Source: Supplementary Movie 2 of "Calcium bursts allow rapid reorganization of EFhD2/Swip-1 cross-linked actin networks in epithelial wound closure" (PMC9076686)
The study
The authors remove, overexpress or mutate Swip-1 in flies and examine macrophage shape and migration, and wound closure in the pupal epidermis.

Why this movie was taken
It compares random macrophage migration inside living prepupae (about 4 h after puparium formation) of five genotypes. Panels, left to right: wild type (WT); Swip-1-eGFP overexpressed in a wild-type background (OE); swip-1 mutant with no Swip-1 protein; mutant re-expressing Swip-1-eGFP; mutant re-expressing Swip-1-D82A/D118A-eGFP, altered in both calcium-binding EF-hands. Cells are grey; the fluorescent marker in the WT and mutant panels is not stated for this movie. Coloured lines are Imaris tracks, coloured by each track's mean speed, 0.06 to 6 µm/min (bar at lower right of each panel, presumably blue slow to red fast). Spinning-disk maximum projections, one every 20 s, printed clock 0 to 1780 s. No scale bar visible.

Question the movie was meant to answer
Does changing the amount of Swip-1, or its calcium-binding sites, affect how macrophages move in the living animal, and if so how?

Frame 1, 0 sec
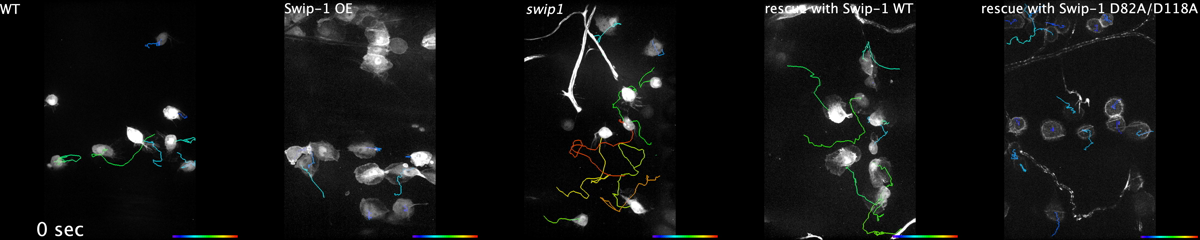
These are macrophages (plasmatocytes), the fly's phagocytic blood cells, crawling inside intact prepupae. At this stage they are known to wander without a wound cue, pushing out broad lamellipodia (PMC8714073) of Arp2/3-branched actin while adhesion and rear contraction move the body. Swip-1 binds actin filaments, and in its human relative calcium tunes actin bundling more than actin binding (PMC3744483), so changing its dose or its EF-hands tests whether it sets the balance between stable spreading and turnover needed for travel.

At the start, the panels differ in cell shape, but so do their markers. Overexpressing and wild-type-rescued cells, seen by Swip-1-eGFP, are broad and sheet-like. Mutant cells have compact bodies with thin, finger-like or tapering extensions, yet wild-type cells look much the same, so this shape cannot be put down to losing Swip-1. The D82A/D118A cells are rounded discs with signal in a rim and in straight lines, so this protein still reaches the periphery.

The tracks are drawn in full from the outset, so they summarise movement to come. Mutant macrophages have the longest, fastest and most looping paths; wild-type and rescued cells are mostly intermediate, and overexpressing and D82A/D118A cells mostly stay local. This hints that Swip-1 restrains migration, but each panel holds only a few cells.

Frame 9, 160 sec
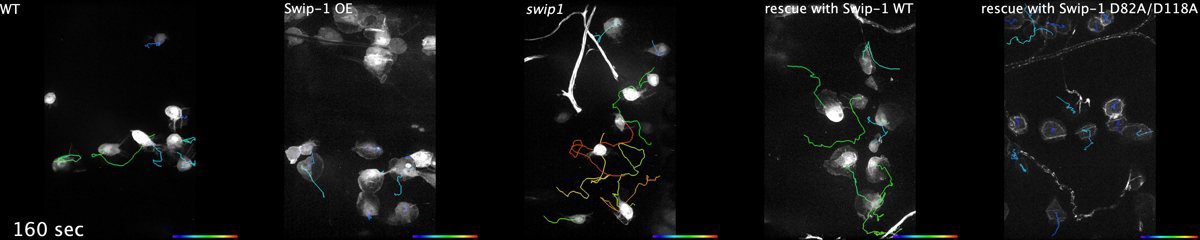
The mutant macrophages show that losing Swip-1 does not stop the crawling cycle of protrusion followed by body advance. The central mutant cell first splays thin, branching extensions from one side while its body barely moves. Between about 60 and 140 s the compact body travels toward that side, then slows as new extensions appear to either flank. Its neighbour lower down stretches into a spindle, spreads a ribbed fan from one flank by 120 s and has folded it back by 160 s, while its body shifts toward the tapered end and swings round. Another cell reworks its fingers with little net travel, so protruding alone is not enough: probably adhesion has to hold before contraction can pull the body forward.

Over the same period most wild-type and rescued cells shift only modestly, but the lowest rescued macrophage moves about 9 µm, against about 14 µm for the central mutant. Overexpressing cells mostly reshape their broad sheets, and D82A/D118A cells stay nearly in place though some outlines become angular. The brief mutant fan fits Swip-1 stabilising lamellae, but actin dynamics are not measured here.

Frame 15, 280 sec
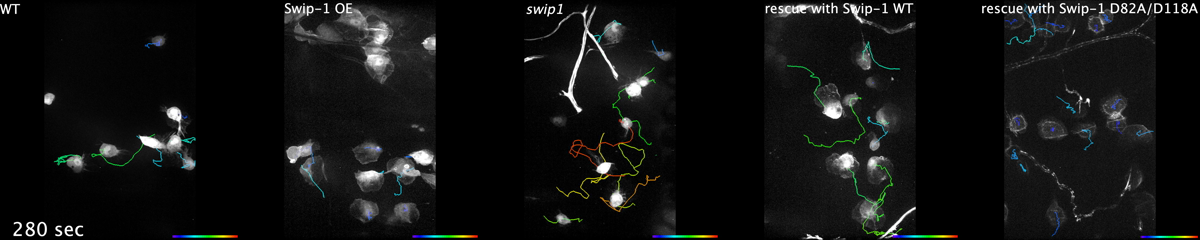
The mutant macrophages show that, without Swip-1, a cell can travel in a direction its elongated shape does not predict. The central cell draws into a spindle, yet its body moves mostly broadside to that long axis, about 14 µm over the two minutes. By 280 s a long, forked extension remains on the side it is leaving, either a retraction fibre still attached or a new protrusion that has not won traction. Small, competing adhesions, rather than one dominant lamella, probably decide which way the body is pulled.

The lower mutant cell first pulls toward its tapered end, then rounds up and bristles with fine fingers, probably losing polarity before choosing a new direction. Near the tracheae, a smaller mutant cell moves quickly up to a bright neighbour and touches it by 260–280 s, the first collision between mutant cells here.

Travel is not confined to the mutant. One wild-type cell crosses about 12 µm, nearly as far as the central mutant, and a wild-type spindle slides along its own axis. A rescued macrophage broadens its sheet around a nearly stationary body, while overexpressing and D82A/D118A cells largely hold position, so spreading and travel are separable.

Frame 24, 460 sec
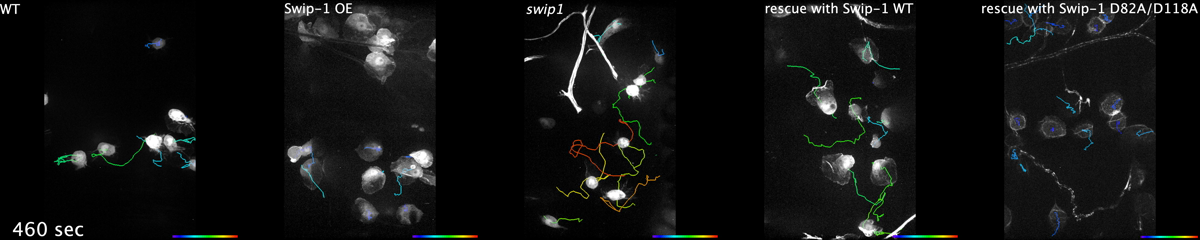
The mutant macrophages now move at different points in the protrusion–traction cycle. The small upper cell, nearly stationary before, travels steadily in a curve. It puts out short processes by 400 s and moves faster toward that flank after 440 s, as expected when a new protrusion wins grip. The central cell rounds from its spindle and slows, while from about 320 s its thin extension stays nearly fixed at the tip and trails. This favours the retraction-fibre reading, with a lingering adhesion perhaps acting as a tether. The colliding pair near the tracheae stays in contact throughout.

The lower mutant cell spreads a broad, ribbed fan by 320 s, largely loses it by 360 s, and becomes a spindle with hardly any net travel. By contrast, a nearly stationary wild-type cell keeps a thin, ribbed sheet spread for the whole interval, with the sheet's broadest part shifting round the body. Swip-1 is therefore not needed to start a lamella, but may help it persist.

The lowest rescued macrophage gathers its sheet into a compact body as it moves, so travel is not unique to mutants. Overexpressing and D82A/D118A cells largely stay put.

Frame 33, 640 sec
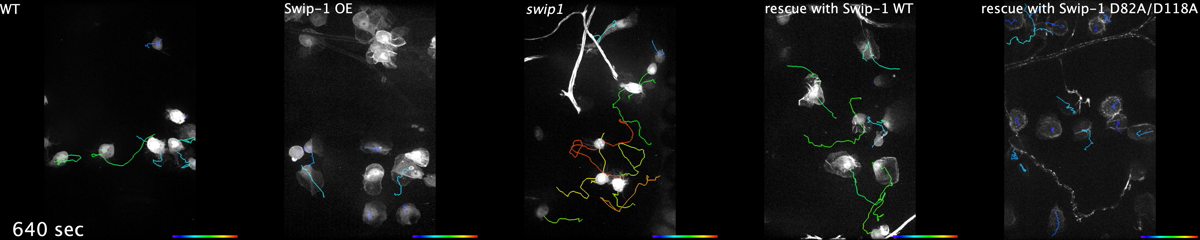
The rescued macrophages show how cells with restored Swip-1 turn lamellae into travel. The upper cell keeps a ruffled sheet ahead of its body. That sheet folds and splits into two lobes by 560 s, while the rounded rear advances about 15 µm and the cell narrows by 640 s, probably through rear contraction. Swip-1-eGFP is brightest along the folds, which may reflect enrichment or simply overlapping membrane in the projection.

The smaller central cell repolarises: it loses its side protrusions by 520 s, builds a lamella on its lower side from 560 s, and its body follows mainly after 600 s. The lag suggests that the new sheet must grip first. Its broad neighbour below extends lamella on the side opposite its original sheet and hardly travels, probably because the opposing pulls balance.

In the mutant, two compact macrophages converge until nearly touching. The pair near the tracheae separates by 540–560 s after almost five minutes together, mainly because the smaller cell leaves. One wild-type cell goes back about 14 µm over the path it had taken, and another folds away its long-held sheet by 600 s. Overexpressing and D82A/D118A cells still mostly hold position.

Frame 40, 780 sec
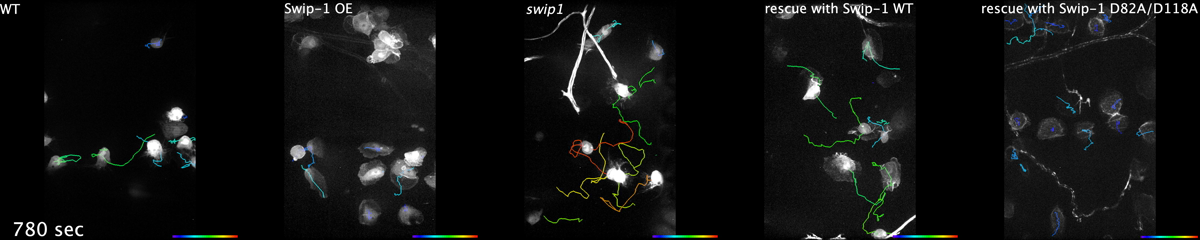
Swip-1-deficient macrophages keep travelling on thin, finger-like protrusions, without a broad visible lamella. The central mutant cell first holds fine extensions ahead of a rounded body. From about 680 s it stretches into a spindle and advances steadily toward them, then rounds up by 780 s as they disappear. Traction at the front followed by rear release probably drives this. Higher up, a spindle-shaped cell likewise shifts toward its fringed flank and its tapered rear shortens. A newcomer appears from the side and brightens, probably by rising into the imaged depth rather than by changing marker expression, and it too moves toward its fingered side.

The converging pair now overlaps, and both cells do the moving: each covers about 8 µm, the smoother one toward its bristling partner and the partner toward its own fringe. Contact repulsion is known in fly embryonic macrophages, but none is visible between these two yet, and the cells may lie at different depths.

A wild-type cell reaches a long, thin process toward a neighbour and its body begins to follow. The upper rescued macrophage gathers its sheet into a compact body and stalls, while the central one keeps moving. Overexpressing and D82A/D118A cells mostly stay local.

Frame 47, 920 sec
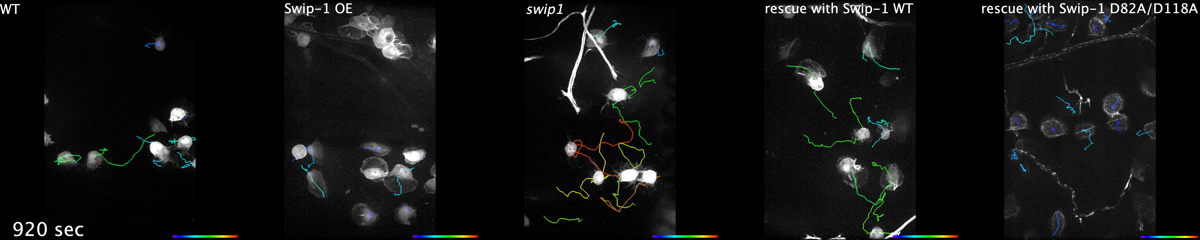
The overlapping mutant macrophages now separate, the second mutant contact here to end that way. A gap opens by 820–840 s and widens as both bodies move steadily apart; the smoother cell keeps rounding while its bristling partner elongates. Contact repulsion could explain this, since embryonic fly macrophages are known to retract their lamellae and repolarise after collision (PMC4398973), but two independently steered cells could also part this way.

The departing bristling cell heads for the newcomer, which advances behind its fingers until about 880 s, then stops. Their fine processes bridge the gap first and the bodies nearly touch by 920 s, so contact may have stalled the newcomer, though no repulsion follows yet. The isolated round mutant cell keeps a steady pace until about 900 s with only faint processes ahead, so a conspicuous lamella is not needed for speed.

Two wild-type cells also close on each other: one moves about 8 µm toward its thin process and the other comes to meet it from about 820 s. Compact bodies led by fine processes are thus not peculiar to the mutant. In the rescue, the central macrophage withdraws its protrusions and rounds up. Overexpressing and D82A/D118A cells remain largely in place.

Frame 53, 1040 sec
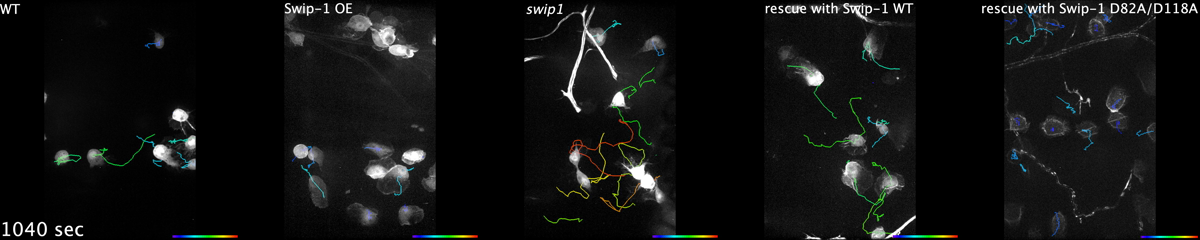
Mutant macrophages now meet again, and contact without Swip-1 does not drive them apart at once. The smoother cell that left its bristling partner reaches out a thin process by 940 s, and the isolated, formerly fast cell puts out fine protrusions toward it by 960 s. They meet in the gap, and both bodies then draw closer as a tapered bridge thickens by 1040 s. Adhesion between the processes could let contraction pull the pair together, though overlap in depth cannot be excluded. The bristling cell presses against the newcomer from about 960 s and stays there, its fringe now pointing away from the contact, and a third cell reaches the newcomer's far side by 1020–1040 s. In embryonic macrophages repulsion takes minutes after the first touch (PMC4398973), so it is too early to rule it out.

In wild type, the two approaching cells bridge their gap with thin processes between about 920 and 980 s. One then backs away, while the other halts and begins protruding on its far side, the clearest repulsion-like response so far.

Higher up, a mutant macrophage spreads a thin, ribbed sheet at 960–980 s and largely loses it by 1020 s, again suggesting lamellae can start but persist poorly. The rescued central macrophage regrows protrusions; overexpressing and D82A/D118A cells mostly hold position.

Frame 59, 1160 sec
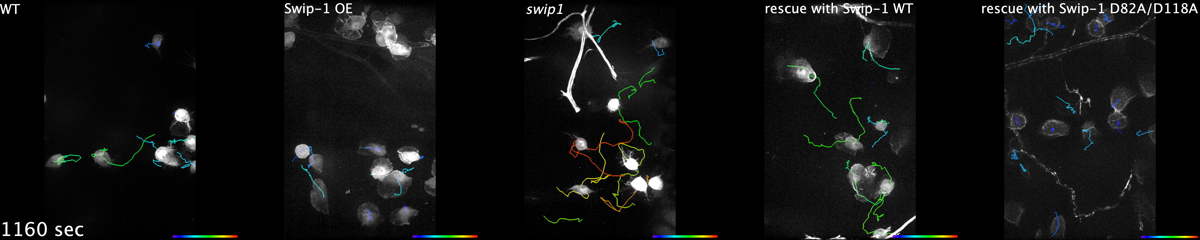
Both mutant contacts now come apart, so meetings without Swip-1 look transient. The bridge between the two fainter cells thins by 1060 s and is gone by 1080 s, so it did not pull the pair together. The upper cell rounds up and regrows fine processes on the side away from its partner, while the lower one reorients into a flatter spindle and shifts away. This renews the case for contact repulsion, though its variability also fits independent steering.

The bristling cell frees itself from the newcomer from about 1100 s and creeps toward its fringe, as if its free-side protrusions won traction. Meanwhile a third cell draws in its spindle, rounds against the newcomer and swings around it; by 1160 s they too are nearly apart. Farther up, a mutant loses its fingers and becomes round.

The two wild-type cells that had met also move apart: one retreats the way it came, the other turns round and heads away behind processes on its free side. Separation after contact therefore happens with Swip-1 present as well. A rescued macrophage broadens its sheet by 1080–1100 s with little travel, while the upper rescued cell advances about 9 µm; overexpressing and D82A/D118A cells mostly hold position.

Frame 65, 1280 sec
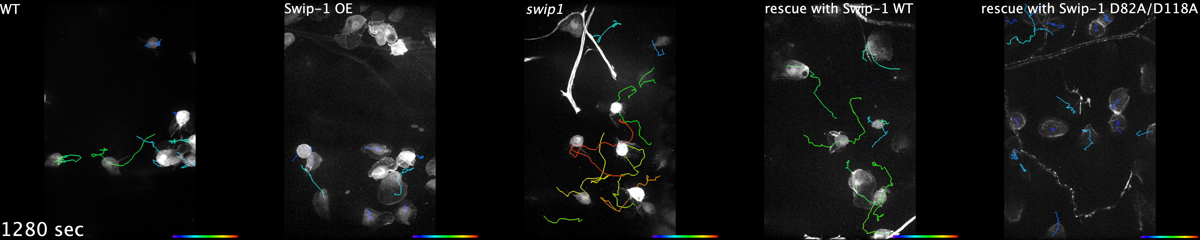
The mutant macrophages show that, without Swip-1, a fringe of fine protrusions can steer steady travel and then be dismantled within a minute. The bristling cell moves toward its fringe, which partly folds or merges by 1220–1240 s. Its body keeps its pace as that fringe disappears, and long fine processes spread from another flank by 1280 s. This is probably a new round of protrusion beginning as the last one is spent.

The third cell breaks fully from the newcomer by 1180 s and moves away, quickly at first, while shrinking and fading; it is probably sinking out of the imaged depth. A fainter cell emerges on the newcomer's other side, and a tapered process of the newcomer reaches it by about 1220 s. They remain together, so contact again gives no immediate repulsion. Farther up, the rounded mutant regrows a thin process from 1260 s but barely moves, as protrusion precedes traction.

The wild-type cell that turned away from its neighbour now travels about 8 µm behind two or three thin processes, and the central rescued macrophage covers about 9 µm behind a lamella, so sustained travel also occurs with Swip-1 present. Overexpressing and D82A/D118A cells mostly hold position.

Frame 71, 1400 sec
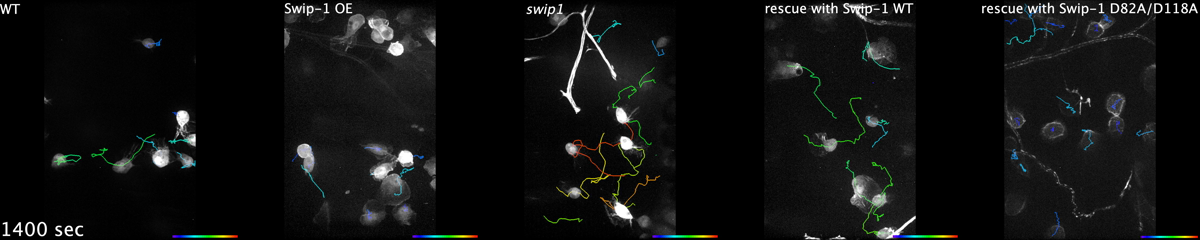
The mutant macrophages show that, without Swip-1, protrusion first and body movement second can also redirect a cell. The upper rounded cell, which had only regrown a thin process, now advances steadily toward that side from about 1320 s and elongates, as expected once a protrusion has gripped. The bristling cell first moves toward it, slows by about 1340 s, then swings toward the fringe on its free flank. That fringe is gathered into a tapered process by 1400 s, when the body moves fastest toward it. The turn comes with the two bodies still apart, so competing protrusions explain it at least as well as contact repulsion.

The newcomer stretches into a spindle and slides about 18 µm, drawing away from its fainter partner and spreading fine processes ahead by 1400 s, so this contact was also temporary.

The wild-type traveller and the central rescued macrophage keep going, each covering about 9–10 µm in these two minutes, as far as the upper mutant cell though less than the newcomer. The wild-type cell leads with thin processes and the rescued one with a ruffled sheet. Overexpressing and D82A/D118A cells mainly reshape or stay put.

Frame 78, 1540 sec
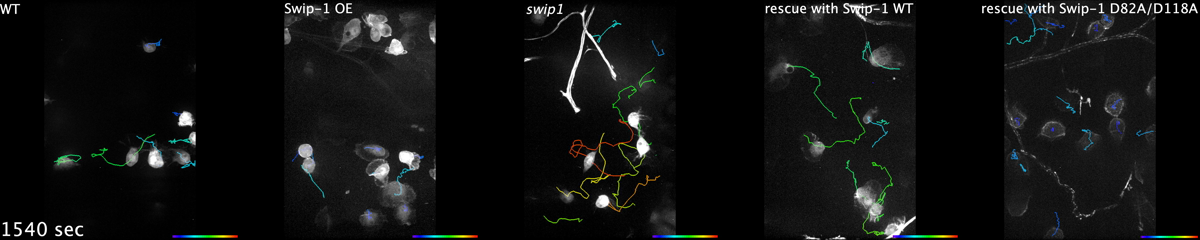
The mutant macrophages show rear retraction finishing a crawling step that thin protrusions began. The newcomer's fine fingers vanish by about 1480 s, yet its long body keeps shortening toward the side they had explored. It is round by 1520–1540 s, when it moves fastest. Probably the front had already gripped, and release of the stretched rear let contraction gather the cell without a visible leading lamella.

The bristling cell rounds up by 1420 s, spreads a skirt of fingers and moves sideways about 13 µm, becoming angular and slowing as the skirt shrinks. The upper cell sends a thin process to it by about 1480–1500 s, but the two bodies drift the same way. Contact again triggers no visible repulsion, which favours independent steering. The cell to their side travels quickly until about 1480 s, then slows as it draws into a spindle, so elongation need not mean speed.

The wild-type traveller turns along a splayed tuft of processes and covers another 10 µm or so, nearly as far as the bristling cell. The central rescued macrophage does the same behind a broad lamella, while the lower rescued ones gather their sheets into compact bodies. Overexpressing and D82A/D118A cells mostly hold position.

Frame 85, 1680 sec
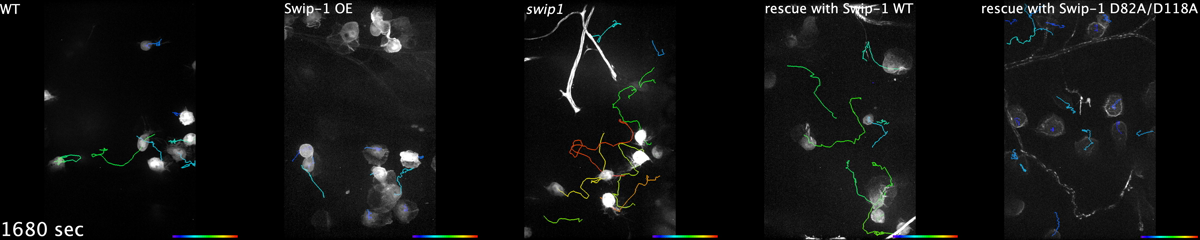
The mutant macrophages show that, without Swip-1, direction can be reset within a minute or two. The newcomer, which had just rounded up, moves on until about 1560 s, trailing thin processes. It bristles with short spikes and stands almost still from 1580 to 1620 s, then from about 1640 s moves back toward its trailing side, where a fringe has spread. Probably those old processes kept their grip while no new front won traction, so the former rear became the leading side.

The cell to the side regains speed after about 1620 s, swinging its spindle round and shortening. It meets a long, wispy extension of the bristling cell by 1680 s without visible repulsion. The upper cell folds away its fringe by 1600 s, then follows the bristling cell; their link thins without pulling them together. A faint cell appearing beside them probably rises into the imaged depth.

The wild-type traveller covers about 13 µm behind its fine processes. The uppermost rescued macrophage, long spread in one place, glides a similar distance behind its broad sheet, so a stable lamella and quick travel can go together. Two D82A/D118A cells that had been joined at a bright seam since the start come apart by 1600 s, after some 25 minutes and with little travel. Overexpressing cells mostly stay local.

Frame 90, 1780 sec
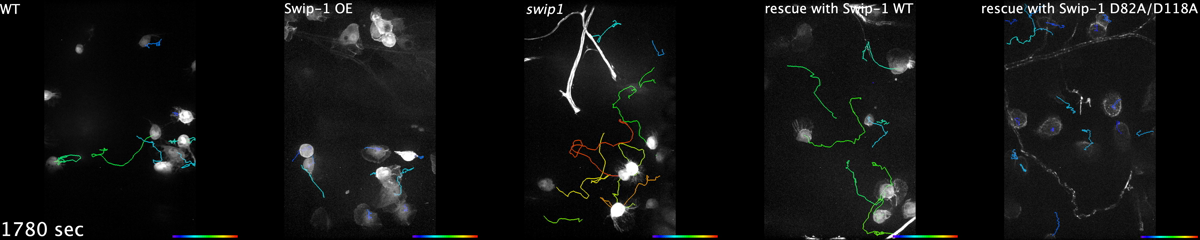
The mutant macrophages show that, without Swip-1, long processes can precede a rapid convergence of two cells. The wispy link between the bristling cell and the cell beside it thickens and shortens as both bodies approach. The side cell advances fastest from about 1700 to 1740 s, then slows as the bodies touch and overlap. Traction along joined processes could do this, though independent crawling is also possible. The bristling cell then spreads fingers around its free sides, but no repulsion follows yet. The newcomer speeds up toward its fringe after about 1720 s, while the upper cell veers away.

The wild-type traveller keeps moving at about 7 µm/min behind one long process, and the uppermost rescued cell goes on behind its sheet. A lower rescued macrophage, whose sheet had overlapped its neighbour, pulls clear by 1720 s, and the central one advances behind a ribbed fan. One overexpressing cell draws into a spindle without travelling, and D82A/D118A cells mostly stay put.

Over the whole movie, Swip-1 appears to restrain migration, since several mutant cells moved fast almost throughout whereas wild-type cells did so only singly and for part of the time. The altered EF-hands do not abolish that restraint. Few cells and unknown expression levels limit this conclusion.

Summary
Fly macrophages crawl by pushing out actin-rich protrusions, gripping, then drawing the body and rear forward. All five genotypes protrude, but they differ in how often protrusion becomes travel. Swip-1-deficient cells travel longest and fastest, mostly on thin, finger-like processes: bodies follow fringes after a lag (60–140, 680–780 and 1320–1400 s), and one cell reverses from about 1640 s. Wild-type cells look similarly compact and finger-bearing, so this style of crawling is not itself a sign of lost Swip-1. Mutant ribbed fans are largely lost within about a minute (120–160, 320–360 and 960–1020 s), whereas one nearly stationary wild-type cell keeps a changing sheet for about six minutes (220–580 s). Mutant cells meet and part repeatedly (260–540 and 780–1180 s), and two converge by 1780 s. Cells re-expressing wild-type Swip-1 travel at intermediate speed behind broad sheets, as at 460–640 and 1160–1540 s. One wild-type cell also makes a sustained run, from about 1100 s to the end. Overexpressing cells keep reshaping their sheets, and D82A/D118A cells remain mostly rounded or angular discs with signal at the rim; both mostly stay local. Swip-1 cross-links actin (PMC10070769), so it probably stabilises lamellae at the cost of the turnover needed for travel. Actin dynamics were not measured here.

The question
The movie answers partly. Swip-1 dose appears to affect migration: by track colour, the central and lower mutant cells average about 3.5–5.5 µm/min, rescued cells mostly 2.5–3.5, wild-type cells up to about 3, and overexpressing and D82A/D118A cells mostly 2 or less. The difference lies in speed and path length. Because mutant paths loop, their net displacement overlaps with that of the rescued cells and the fastest wild-type cell. Rescue supports Swip-1 loss as the cause. D82A/D118A cells are slow, below the rescue, so altered EF-hands do not abolish restraint and may strengthen it, since calcium is reported to make Swip-1 cross-links transient (PMC10070769). Different expression levels could also explain this. In cultured mammalian cells, knocking down the relative instead reduced spreading and migration (PMC3744483), so the effect may depend on cell type and setting. Each panel holds few cells, apparently from one animal, and several upper mutant cells are slow too.

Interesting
1. Without Swip-1, lamellae start but collapse quickly (120–160, 320–360, 960–1020 s), while a wild-type cell holds a ribbed sheet at 220–580 s and again for most of 880–1400 s. Swip-1 may be needed for persistence rather than initiation. Confidence is moderate to low, because few lamellae can be compared and that wild-type cell was hardly travelling. Test: image the same membrane and F-actin markers in every genotype and measure lamella lifetime at matched speed.

2. Contacts have varied outcomes. Mutant pairs separate after minutes (260–540, 780–840 s), lose a bridge (1080 s) or converge (1780 s). In wild type, two cells bridge their gap at 920–980 s, then one backs off and the other turns away, resembling embryonic contact repulsion, which also takes minutes and needs lamella to meet lamella (PMC4398973). A D82A/D118A pair stays joined until about 1500 s, perhaps because stable cross-links or slow crawling delay release. Confidence is low, as projections hide depth and there is one clear wild-type encounter. Test: score collisions in 3D in all genotypes with a microtubule marker.

3. A mutant cell reverses toward its own trailing processes (1580–1680 s). Persistent rear adhesions may seed a new front. Confidence is low, from one clear case, and a wild-type cell also retraced its path (460–640 s). Test: image tagged integrin or talin with F-actin, then sever trailing processes by laser.

